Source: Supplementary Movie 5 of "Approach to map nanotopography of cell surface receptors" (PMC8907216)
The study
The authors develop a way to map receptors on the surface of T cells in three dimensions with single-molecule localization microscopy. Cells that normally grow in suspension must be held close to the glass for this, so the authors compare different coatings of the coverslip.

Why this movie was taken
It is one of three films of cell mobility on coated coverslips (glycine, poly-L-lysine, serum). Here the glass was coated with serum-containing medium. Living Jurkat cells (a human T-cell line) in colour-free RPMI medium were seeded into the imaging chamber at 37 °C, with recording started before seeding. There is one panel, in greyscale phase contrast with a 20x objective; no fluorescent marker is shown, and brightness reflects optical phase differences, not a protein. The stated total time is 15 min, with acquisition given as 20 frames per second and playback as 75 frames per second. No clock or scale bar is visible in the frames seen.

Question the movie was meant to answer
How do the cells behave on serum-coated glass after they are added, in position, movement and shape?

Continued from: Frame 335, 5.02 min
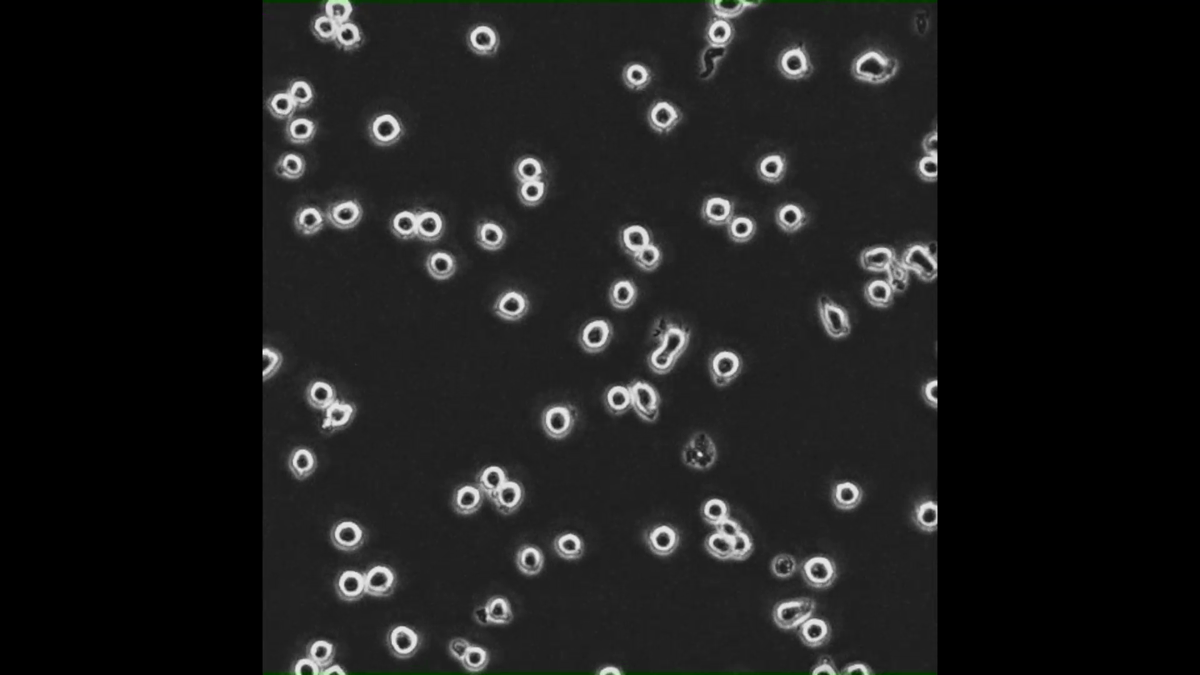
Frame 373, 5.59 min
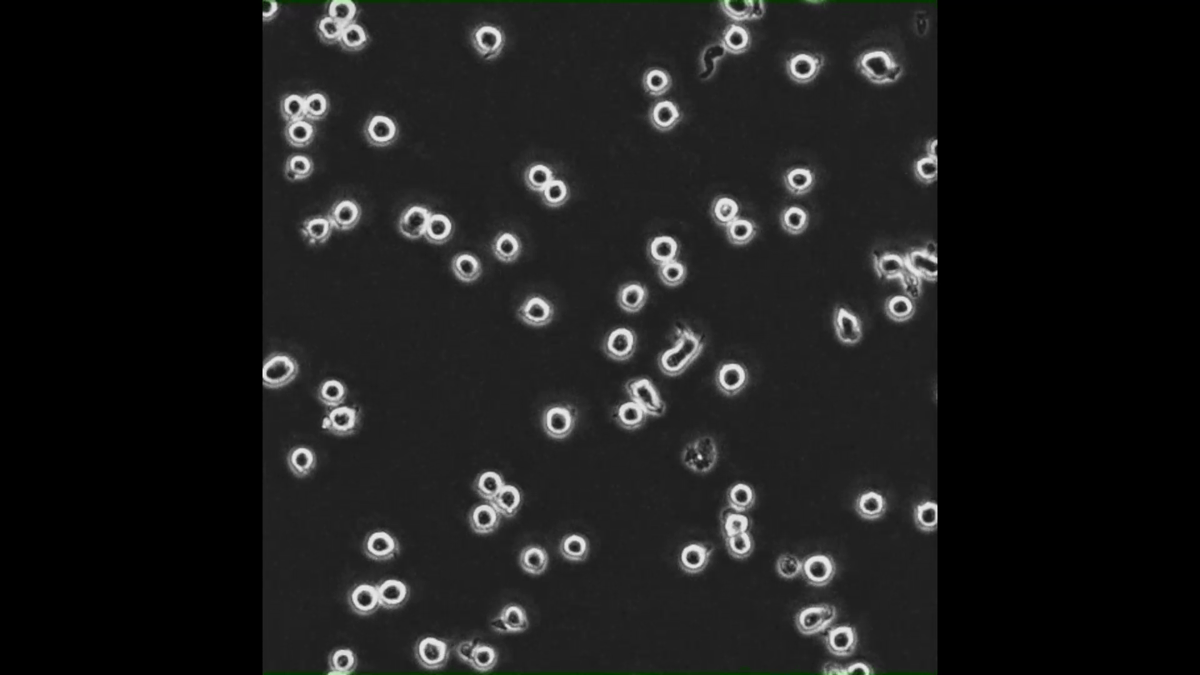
The serum layer still holds some bodies firmly, but staying put need not mean healthy, integrin-based adhesion. A large round cell left of centre stays in place, as does the granular, halo-free body that drifted past earlier and has now come to rest; it is probably a dying cell. Nonspecific sticking could explain the latter, while many round cells still drift by half to one diameter.

Between these two, a round cell pivots around an elongated neighbour that barely moves, keeping contact. Flow probably pushes it around a better-held cell. At lower right, a crowded group rearranges into a column of three bodies, through sliding and the merging of a small body with a larger one between 5.3 and 5.5 min; these were probably two lobes of one cell rounding up.

The former dumbbell loses most of its waist and becomes a thicker bent rod, making a cleavage furrow unlikely. Its spikes persist at one end as it drifts, so they do not anchor it. A right-hand neighbour withdraws its knob within about 30 s, and the tailed spindle shortens to a teardrop, consistent with cortical contraction. No broad lamella forms.

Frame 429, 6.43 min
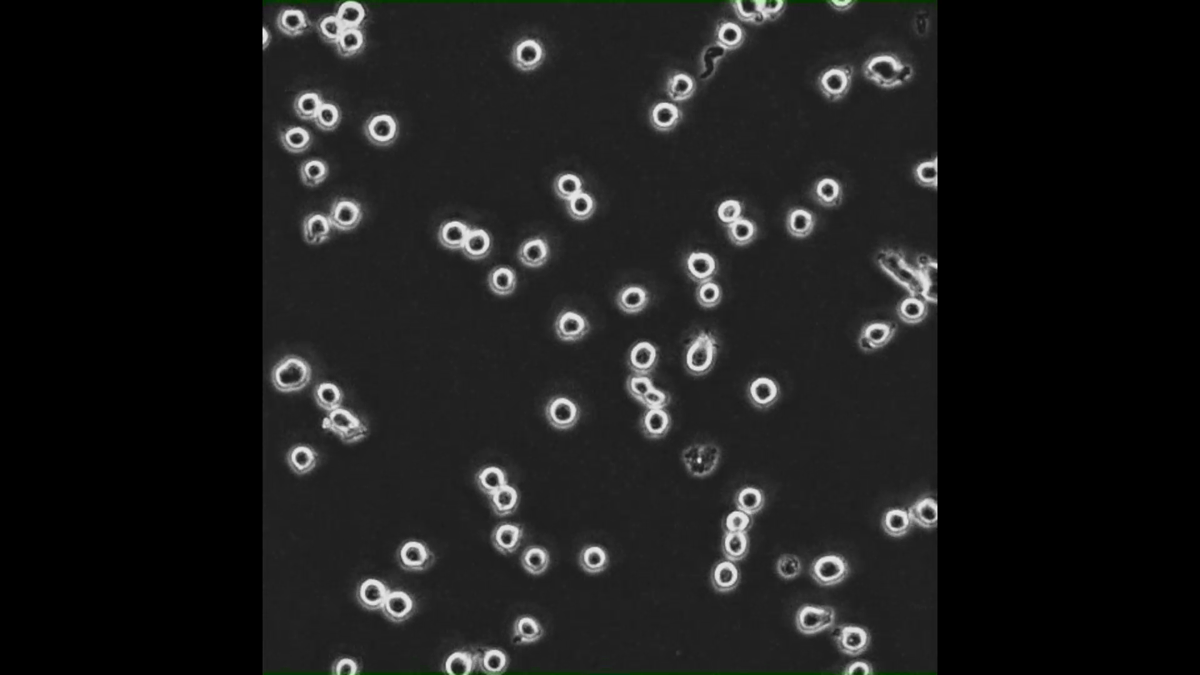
The former dumbbell finishes retracting: its spike-bearing upper end shortens steadily until most of the body lies in the lower lobe, leaving a compact teardrop. Cortical contraction probably drove cytoplasm forward. The spikes remain clustered at the shrinking end, so retraction fibres or a uropod-like rear now fit better than leading filopodia. There is still no sign of division.

Its elongated neighbour stays put while the pivoting round cell slides past beneath it and another drifts in from upstream. From about 6.15 min this held cell forms a waist and becomes two-lobed. The dumbbell shows that such a waist can be reversible, so cytokinesis cannot be assumed.

Two held cells, at left and at the right edge, instead stretch into ragged, elongated shapes by local protrusion or drag against small contacts; neither forms a broad lamella. Several round cells also hold position while neighbours drift about a diameter. The large round cell left of centre creeps sideways after 6.01 min, so I called it firmly held too readily.

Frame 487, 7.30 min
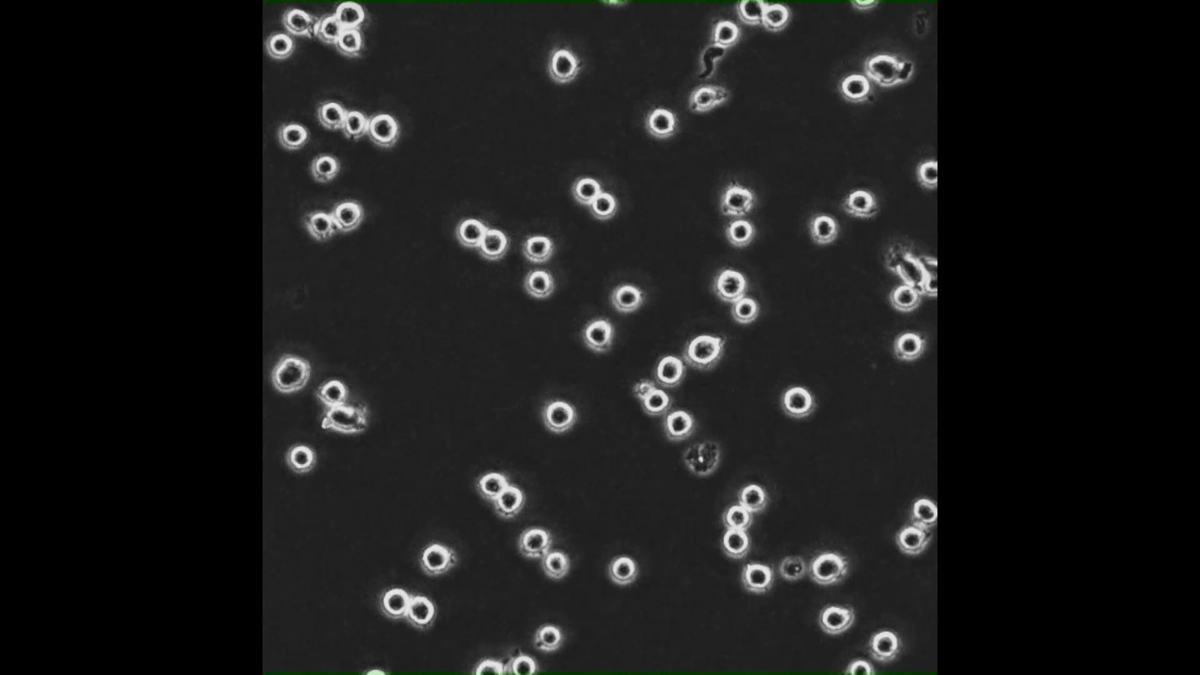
Cortical retraction continues, and the held two-lobed cell now repeats the former dumbbell's sequence. Its downstream lobe rounds and brightens while the upstream lobe dwindles from about 6.7 min to a small, crumpled, granular remnant. Cytoplasm probably flowed through the neck as the rear contracted, although breakdown of that lobe is possible. Such unequal lobes argue further against cytokinesis. The former dumbbell absorbs its narrow, spiky end, which swings from upstream to the downstream side, and becomes an oval with one point. Its body hardly moves, suggesting renewed anchorage through a hidden basal contact.

Loose cells still drift about one diameter. A drifting pair catches against a held cell at upper left, while the column's lowest cell leaves three stationary companions. A few compact cells instead edge slightly upstream, which flow cannot explain; weak active motility or rolling on a contact is likelier. The ragged cell at the right edge shortens, whereas one beneath the fixed fragment elongates as it drifts. No broad lamella forms.

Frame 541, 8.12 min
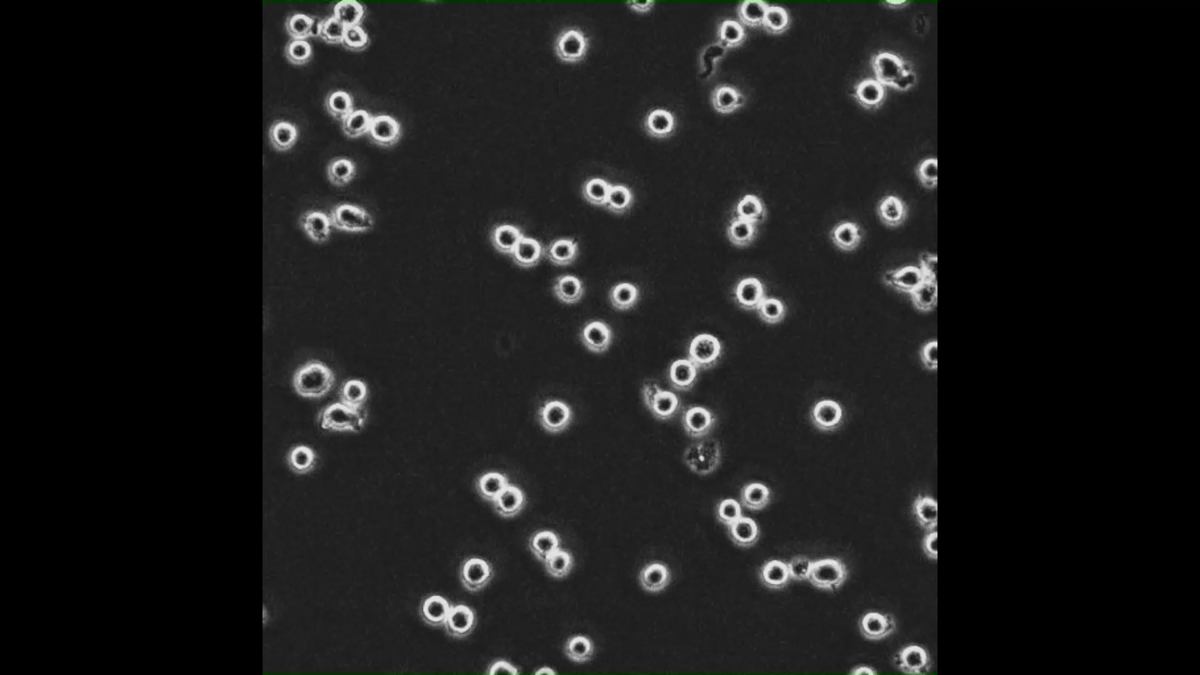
Cortical contraction finishes rounding the former dumbbell without releasing it. The cell absorbs its last point by about 7.7 min and becomes a smooth sphere that stays in place, so a small basal contact probably persists after the protrusion is gone. The other two-lobed cell does not complete this sequence: its granular remnant remains attached and stretches beside the main body as both creep downstream, leaving a stalled rear or a damaged lobe possible.

Elongation elsewhere also proves temporary. The drifting cell beneath the fixed fragment rounds up except for a knob, and a ragged cell right of centre becomes compact as it meets its slower neighbour. By contrast, a round cell at upper left stretches downstream, through active protrusion or drag on a held end.

Many loose cells still drift about one diameter while several equally round ones stay put. A faint unfocused object travels roughly five times farther in the same direction, again supporting faster flow above the glass. No broad lamella forms.

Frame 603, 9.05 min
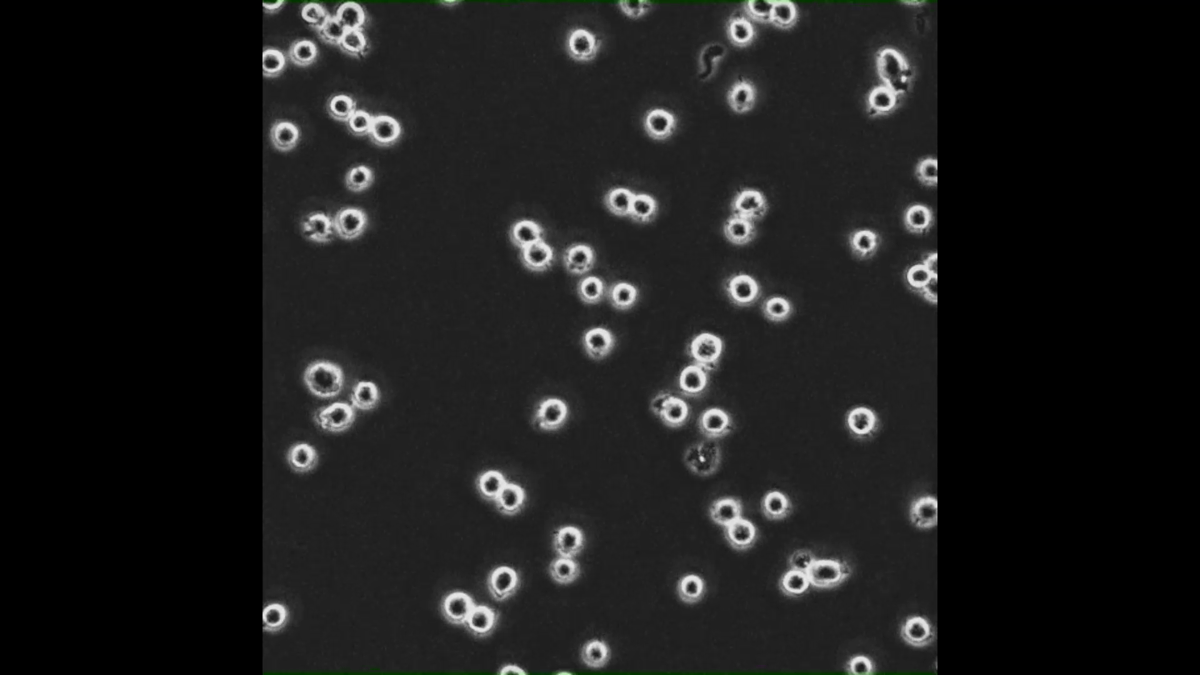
Loose cells are beginning to slow: the median drift falls to about 0.4 diameter per minute, from about 0.6 in the previous interval, and more cells barely move. Weaker flow near the glass or stronger basal contacts could explain this.

Cortical contraction is reversing most of the remaining elongations, yet rounding still does not decide whether a cell is held. The upper-left cell stretched downstream keeps that form until about 8.7 min, then becomes round almost in place by 8.9 min. That speed fits a rapidly retracted extension, not progressive spreading, while its touching neighbour becomes more ragged. The ragged cell at the right edge rounds by about 8.4 min, and the elongated cell at left shortens more gradually.

At lower right, a drifting round cell slides past a small granular body, nudges it sideways, and stops against an oval cell that hardly moves. The better-held cell is thus an obstacle, and the granular body, perhaps a dying cell, is only weakly anchored. Above it, one member of a three-cell cluster drifts away while two stay. Several pairs instead travel together, one rotating, so contact may persist without anchorage. No broad lamella forms.

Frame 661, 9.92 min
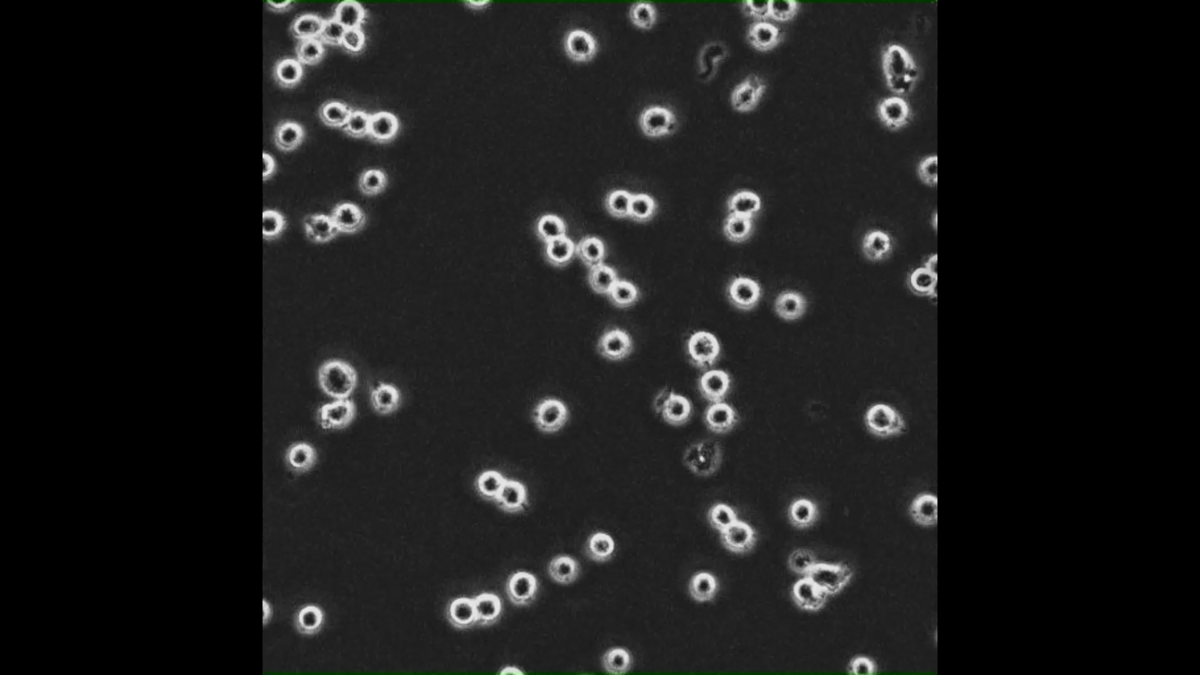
Loose cells drift at about half their pace of two minutes ago, and the few better-held cells are now collecting them, so apparent clusters need not reflect specific adhesion between cells. Near the centre, a drifting pair and two single cells line up behind a cell that hardly moves, forming a five-cell chain by 9.92 min. Elsewhere contact gives way: the upper member of a lower-central pair drifts off by about one diameter while its partner stays.

Protrusion remains brief even in held cells. Just above the granular body, a nearly stationary cell sharpens downstream into a spindle from about 9.3 min, then loses its point between 9.77 and 9.92 min, consistent with rapid cortical retraction. Two nearby cells also lose knobs. By contrast, the oval cell at lower right becomes ragged and angular as its round neighbour slides along it, and a drifting cell at right gains a downstream point; active protrusion or local drag could explain either.

A faint unfocused object again outruns settled cells, so the medium above them is still moving. No broad lamella forms.

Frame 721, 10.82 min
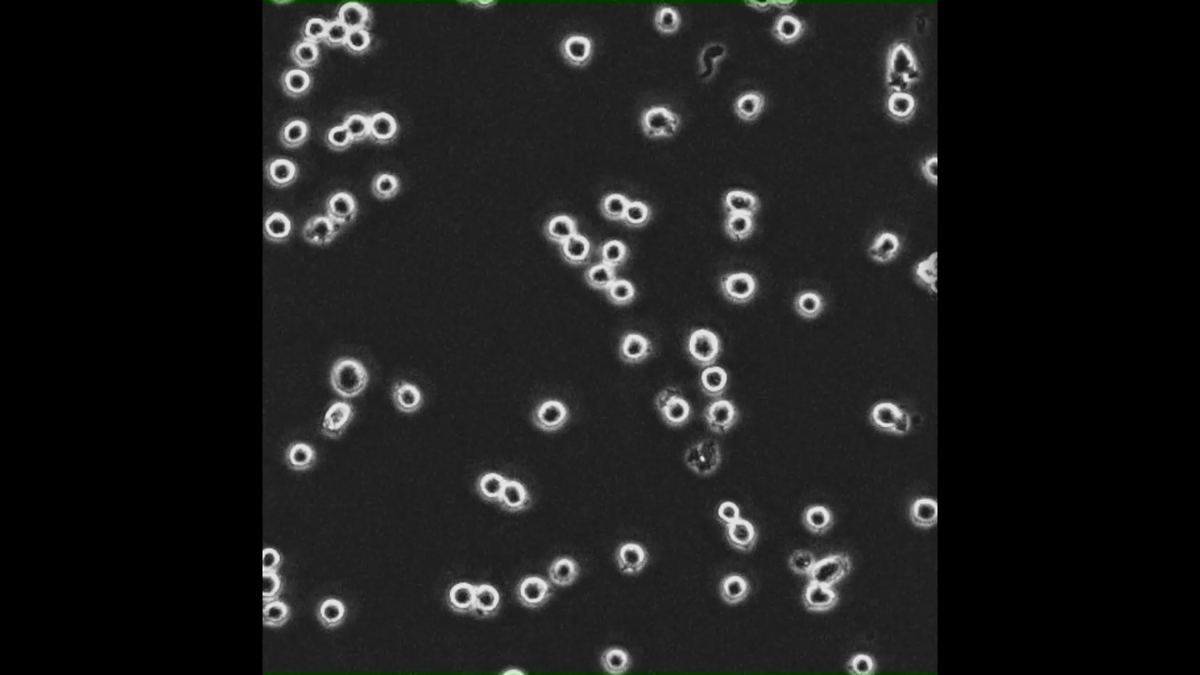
The loose cells keep slowing although the medium above them still streams. The median cell now moves only about a quarter of a diameter in this interval and few reach a full diameter, yet two small unfocused particles cross in the same direction at about 30 diameters per minute, as fast as the object seen at 2.1–2.5 min. Their height is unknown, so near-glass flow may have weakened, but strengthening basal contacts are equally plausible.

Contacts with better-held cells slow the loose cells without trapping them. In the central chain, the middle cell slides over its nearly stationary neighbour to the downstream side by about 10.5 min, then pauses, while the pair behind moves up. The "collection" I described was thus at least partly a temporary pile-up. At upper left, the first cell in a row swings around the next. A touching pair at lower left moves nearly half a diameter across the flow, perhaps by weak active motility or rolling.

In a held lower-central pair, the upper body shrinks, mostly between 10.1 and 10.5 min, while the lower stays put. This may be one two-lobed cell retracting a lobe, or a separate cell rounding up; focus sharpens here, so smaller size changes elsewhere are unreliable. A spindle-shaped cell beneath the fixed fragment rounds almost in place, whereas the pointed right-hand cell bulges downstream into a small lobe. No broad lamella forms.

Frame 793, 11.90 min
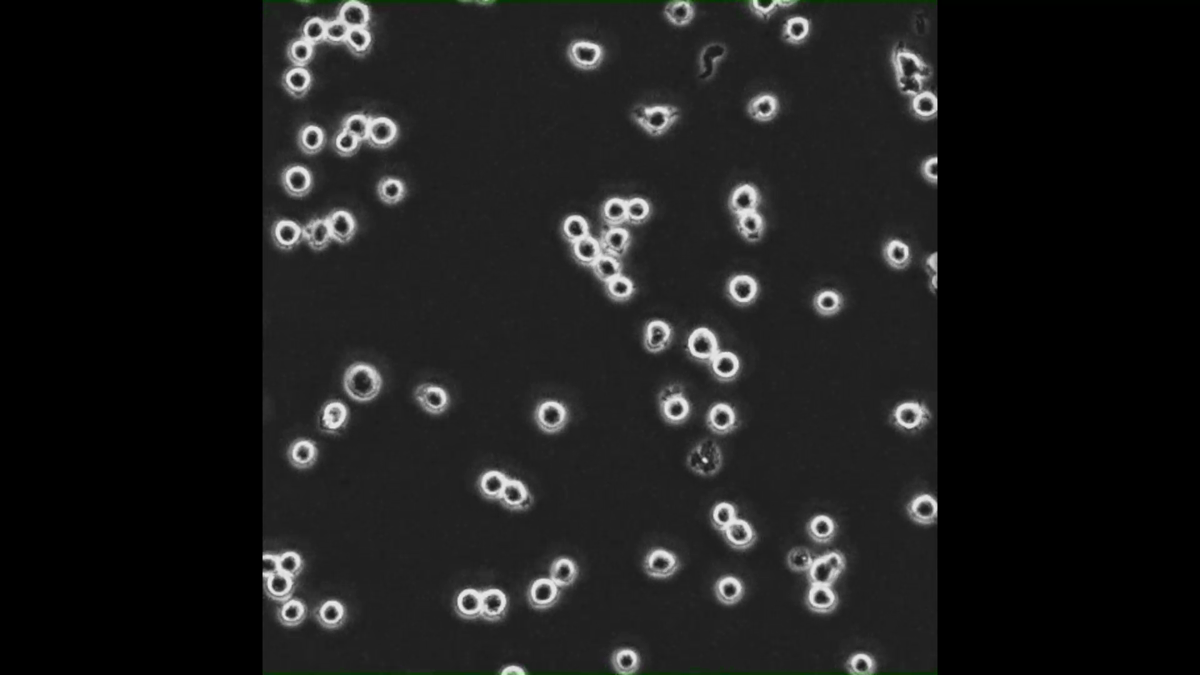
Some held cells now extend protrusions as well as withdraw them, and one shows this unusually clearly. Above the central chain, a nearly stationary irregular cell first rounds up by about 11.36 min, then extends two opposite points within roughly 20 s and keeps both to 11.90 min. One points upstream and the other downstream, so one-way drag cannot easily explain them; local actin-driven protrusion from a held body is likely, but the points remain narrow.

Cortical contraction still dominates elsewhere: the pointed right-hand cell absorbs its downstream lobe by about 11.36 min and drifts on as a round body.

The central chain tightens as the pair behind moves up while its downstream-end cell barely moves, so the pile-up persists longer than I suggested. Nearby, a round cell swings to the downstream side of a held oval cell without separating. The shrunken upper body of the lower-central pair enlarges again, weakening simple lobe retraction.

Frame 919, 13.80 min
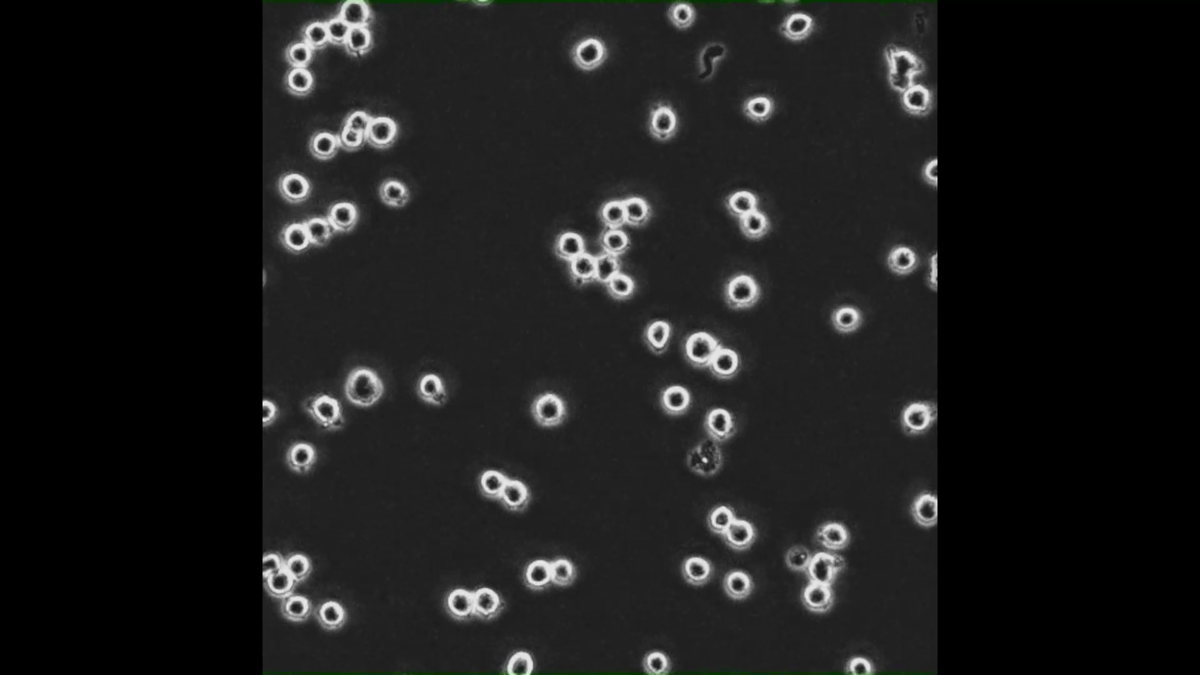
Common drift continues the decline that began at about 8 min and is now nearly gone. The median cell moves less than a fifth of a diameter over nearly two minutes, and only a few travel about one diameter. Weaker flow near the glass, stronger contacts, or both could explain this; no fast unfocused particle is clearly visible in this interval, so flow above the cells cannot be judged.

Protrusion remains reversible. The cell with two opposite points above the central chain keeps them until 12.22 min, then rounds up almost in place by 12.54 min, so these points did not begin stable spreading. The formerly two-lobed cell loses nearly all of its granular remnant by 12.85 min as its body shifts slightly toward it. Cytoplasm and cortex were probably reabsorbed, making a slow rear retraction likelier than the damaged lobe I considered, although a shed fragment is not excluded.

As steady drift fades, local motion stands out: in the lower centre, one cell leaves its neighbour and touches it again by 13.48 min, while the chain bends. Rolling, weak motility or small currents could contribute. A cell at left turns ragged after 13.17 min, but no broad lamella forms.

